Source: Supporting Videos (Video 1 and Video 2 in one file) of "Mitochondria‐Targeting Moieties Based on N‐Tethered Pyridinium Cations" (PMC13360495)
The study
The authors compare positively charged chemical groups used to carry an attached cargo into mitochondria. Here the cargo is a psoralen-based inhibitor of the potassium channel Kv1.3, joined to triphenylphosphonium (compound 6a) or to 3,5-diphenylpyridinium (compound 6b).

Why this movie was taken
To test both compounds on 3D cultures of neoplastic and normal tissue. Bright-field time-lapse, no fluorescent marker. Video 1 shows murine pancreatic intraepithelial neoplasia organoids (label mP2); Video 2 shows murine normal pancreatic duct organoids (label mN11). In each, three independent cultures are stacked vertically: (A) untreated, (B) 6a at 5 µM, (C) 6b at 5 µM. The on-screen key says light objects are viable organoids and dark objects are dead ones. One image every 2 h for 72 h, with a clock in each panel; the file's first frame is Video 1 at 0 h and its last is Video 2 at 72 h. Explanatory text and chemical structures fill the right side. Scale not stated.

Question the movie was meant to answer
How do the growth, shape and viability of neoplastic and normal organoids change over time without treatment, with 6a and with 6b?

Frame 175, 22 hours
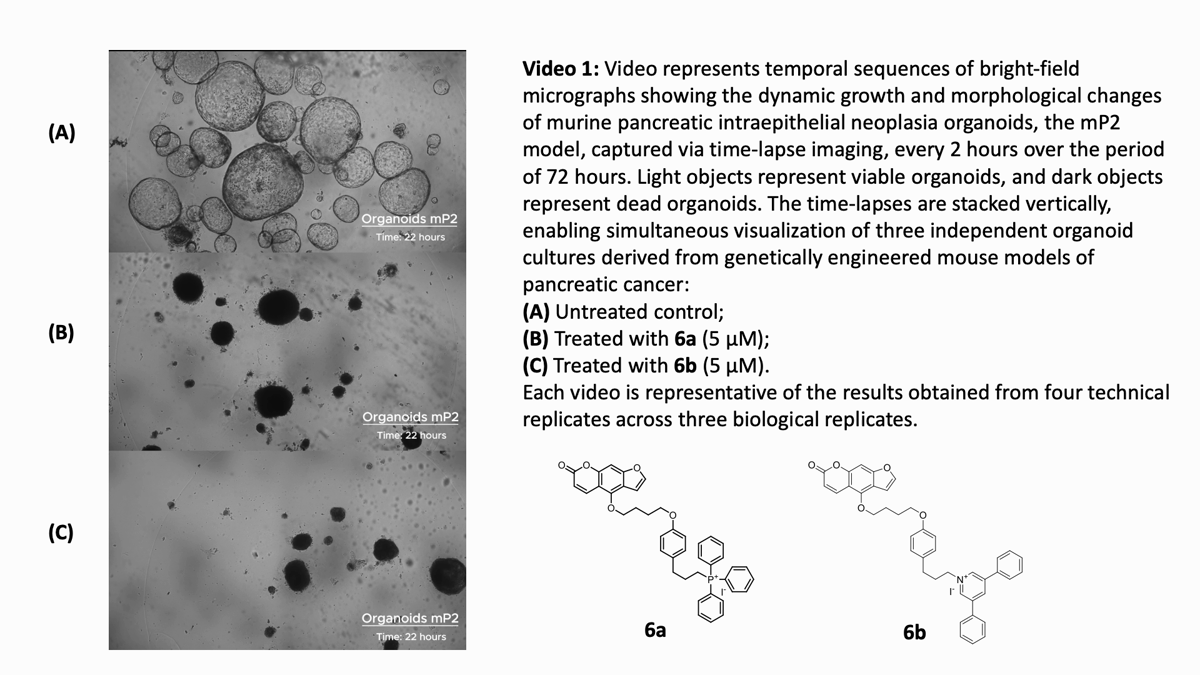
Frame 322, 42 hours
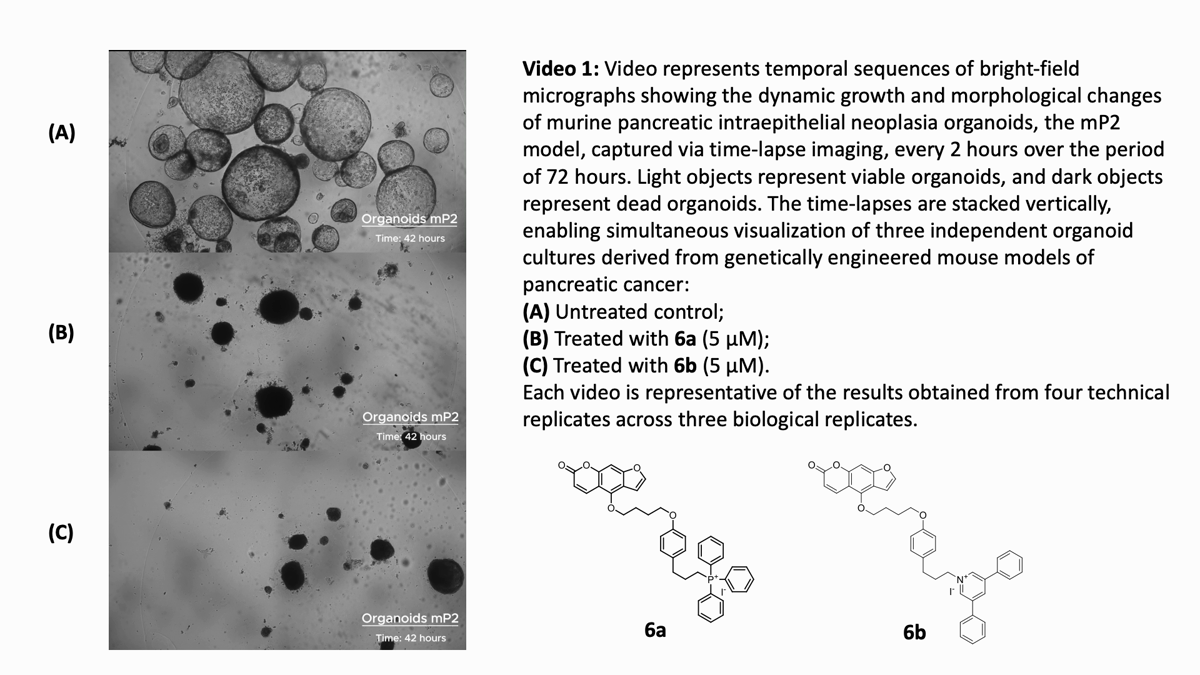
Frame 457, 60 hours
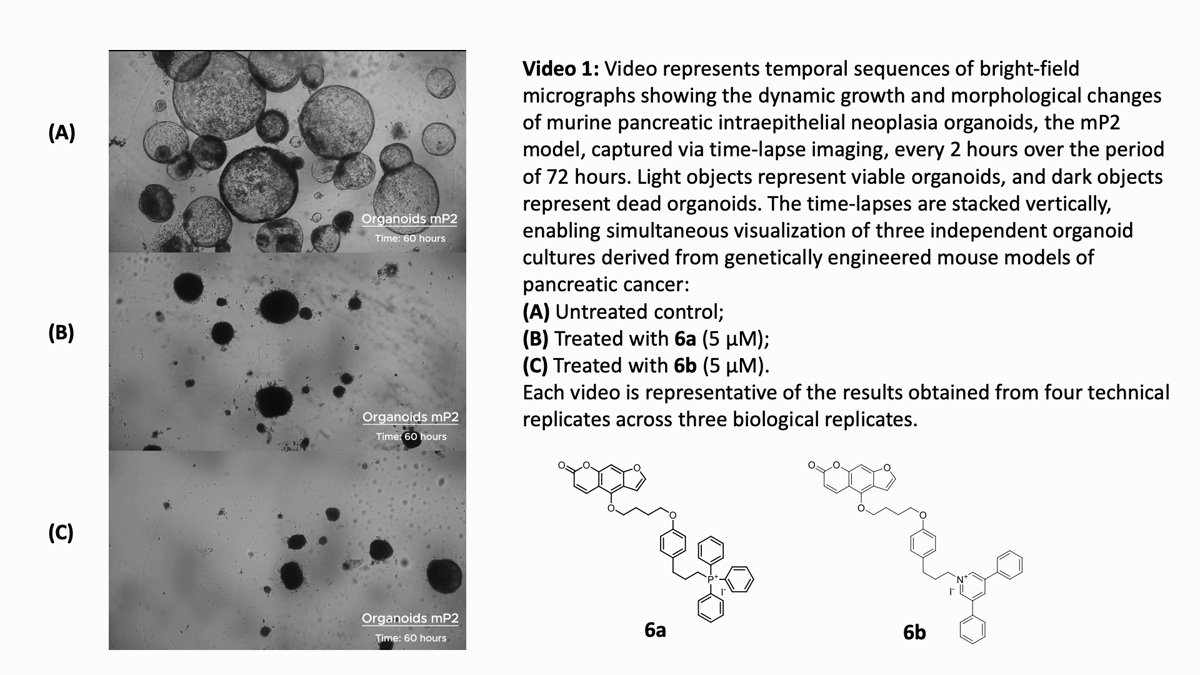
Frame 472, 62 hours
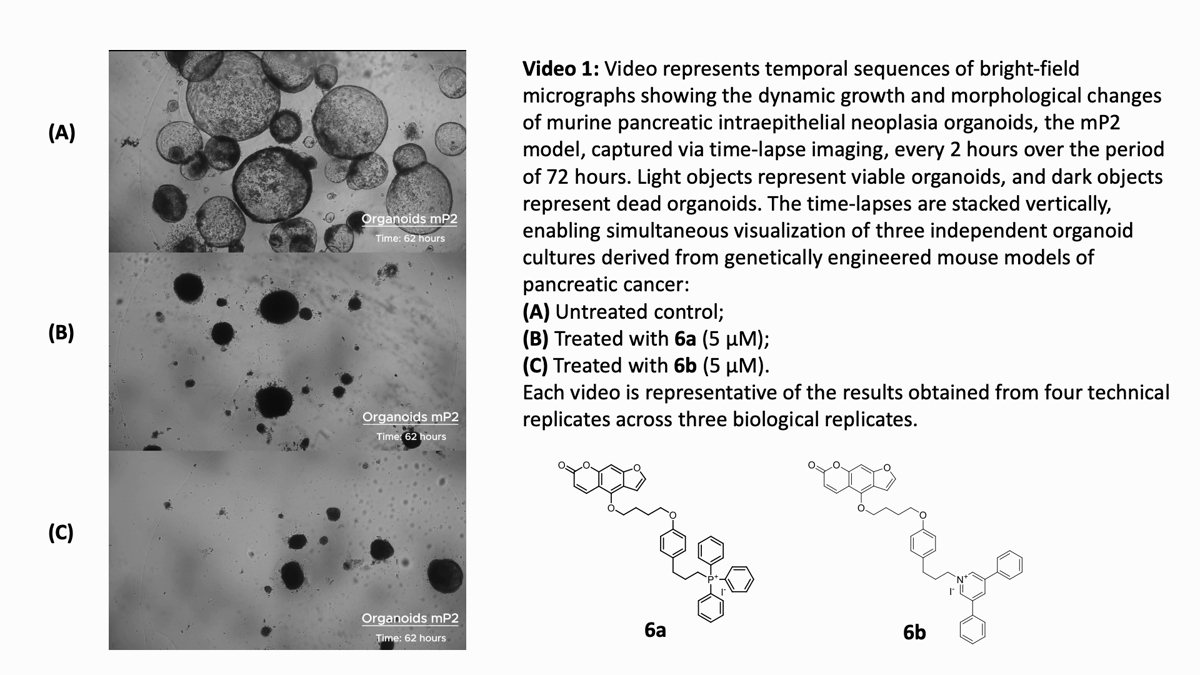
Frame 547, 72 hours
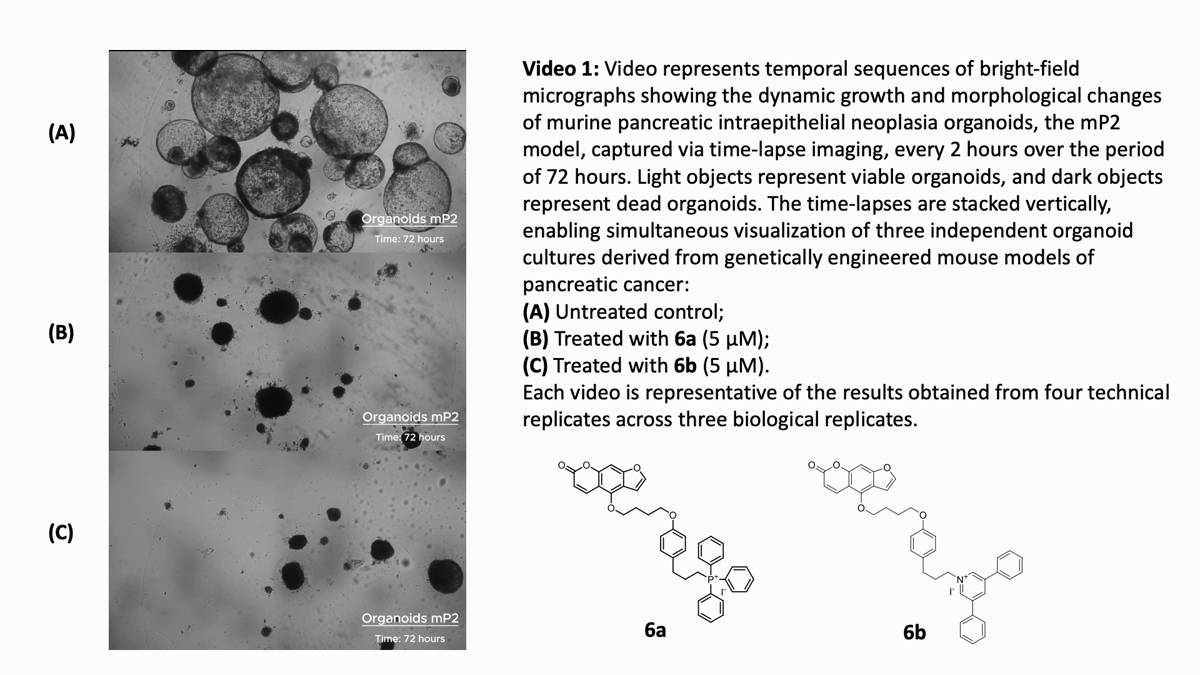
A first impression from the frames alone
6b takes longer to collapse some normal cysts than neoplastic ones; 6a shows no such gap. In the frames, 6a makes both tissues dense by about 10-12 h. Under 6b the neoplastic cysts are dark by about 16 h, the edge one last. Several normal cysts hold part or all of their volume much longer and collapse only at 26-40 h. The end point is not selective, but timing may differ between tissues for the pyridinium carrier only. Slower uptake, stronger efflux or lower mitochondrial potential in normal duct could explain this (inference). The normal 6b field is also more crowded with fragments that could deplete compound.

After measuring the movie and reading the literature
Pyridinium drug delays, not prevents, normal organoid collapse
In one filmed well each, larger organoids from normal mouse pancreatic duct took about twice as long as pre-cancerous ones to collapse under the pyridinium-carried drug 6b (7 versus 5 measured), with no such delay under the phosphonium-carried 6a; all 17 normal ones followed had collapsed by 42 hours, although the paper describes them as spared.

Pancreatic duct organoids are fluid-filled cysts. When the epithelium fails, the lumen is lost and the cyst condenses into an opaque ball, which the authors read as death. The question is whether 6b does this later in normal than in neoplastic cysts, while 6a does not.

Two tests that the claim needs cannot be run here: replicate wells, and a lower 6a dose. Each condition is one well, so what follows describes those wells.

In them, the lag is there. Under 6b, cysts of at least 10 px radius reached half darkness at a median of 8 h if neoplastic (n=5; a sixth, slow and faint, was excluded) and 18 h if normal (n=7). All seven normal cysts reached 90% later than all five neoplastic ones, 24-42 h against 14-16 h. Under 6a the half-times were 6 and 6 h, n=9 and 5. Whole-panel opacity, which involves no choice of cysts, gives half-times of 7 h and 17 h under 6b and 3 h and 5 h under 6a. Against this, fixed darkness cut-offs weaken the gap (p=0.05-0.07 at two of three), and small normal cysts often condense by 8-12 h. The lag belongs to the larger cysts.

It is a delay. By 42 h all 17 normal cysts that I followed had lost their lumen, and none recovered by 72 h. The paper says normal organoids under 6b 'remained predominantly viable' and concludes that they are spared. Figure 10 compares neoplastic at 16 h with normal at 10 h, and S42 ends at 24 h with normal cysts already darkening. The tissue contrast is therefore the authors' own; what the movie adds is that, in this well, it does not last.

The cause is untested. S36 offers a parallel: in human lines 6b depolarises mitochondria more slowly than 6a, with non-tumour cells lagging further behind. But 24 h death in those lines favours tumour cells under both compounds, so slower uptake, efflux or lower potential in normal duct remains a guess. Depletion by a crowded field is less likely: the neoplastic panels held more cyst area and died faster, and position in the field did not predict timing, though with seven cysts that test is weak and fragments were not measured. Uneven dosing stays open because solubility is below 1 uM.

The nearest outside work that I opened, PMC5925966, reports sparing of HPDE by related compounds at one 24 h end point. A dose series of both compounds, followed to 72 h with a viability dye and per-well timing, would decide.

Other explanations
(1) Lower effective dose in the normal 6b well, about 25%. For: one well each; solubility below 1 uM but dosed at 5 uM; field crowded with fragments. Against: summed area of scored cysts is larger in the neoplastic 6b panel (9,997 v 6,579 px) and largest in neoplastic 6a (22,585 px), which died fast; timing within the normal 6b panel does not follow position towards the crowded side (rho 0.32, p=0.48, n=7, weak test); S42 agrees. Fragments themselves were not measured.
(2) Dose-time effect, about 15%: 5 uM 6a may be too strong for a 2 h interval to show a tissue gap. Untested; a lower 6a dose is needed. Size-matched 6a, with normal faster (n=5 each), does not favour it.
(3) Cyst size, about 5%. For: small normal cysts go first. Against: gap persists at 10-22 px (3 v 7); no size trend in the larger normal cysts (rho -0.18, n=7); neoplastic are larger in the movie, normal larger in S42, normal slower in both.
(4) Imaging artefact, below 3%: clocks consistent, jumps filtered, controls stay light.
(5) Opacity is not death: no dye, so the timing is of collapse; dark = dead is the authors' key.

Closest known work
Nearest: PMC13360495 (source; opened). Same wells and same contrast, reported as selectivity. Left as new: the size of the lag, and that in the filmed well it ends in collapse of all 17 scored normal cysts.
PMC5925966 (opened in passages): mitochondria-targeted PCTP and PCARBTP kill pancreatic cancer lines and spare HPDE at 24 h. Same drug family and selectivity claim; 2D, single end point, no pyridinium.
PMC5626813 (opened in passages): states PAPTP and PCARBTP shrink tumours without affecting healthy tissue; no organoids or timing in the passages read.
PMC11213728 (opened in passages): PAPTP kills pancreas cancer cells; passages returned had nothing on organoids or normal tissue.
PMC9179813, PMC10036429, PMC5386467: search result only, not opened.

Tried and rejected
Edge-and-threshold area failed because debris and gradient halos inflated masks. A first opacity score with a 48-72 h plateau was corrupted by frame jumps (false 56 h values); replaced by text-free registration, median filter and 44-50 h plateau. A half-time score on the darkest 10% agreed with the main score (10 v 18 h, n=6 v 7, p=0.005); looser absolute cut-offs gave p=0.05-0.07. Two 6a neoplastic cysts swept away by a collapsing neighbour were dropped. Including all cysts with adequate contrast regardless of size: t50 8 v 16 h, p=0.003; t90 16 v 27 h, p=0.02; n=6 v 12. Scores below 10 px are unreliable (for example 0 and 40-46 h in neoplastic 6b). No scale bar; scoring not blind; scores and cut-offs were chosen after seeing the movie.

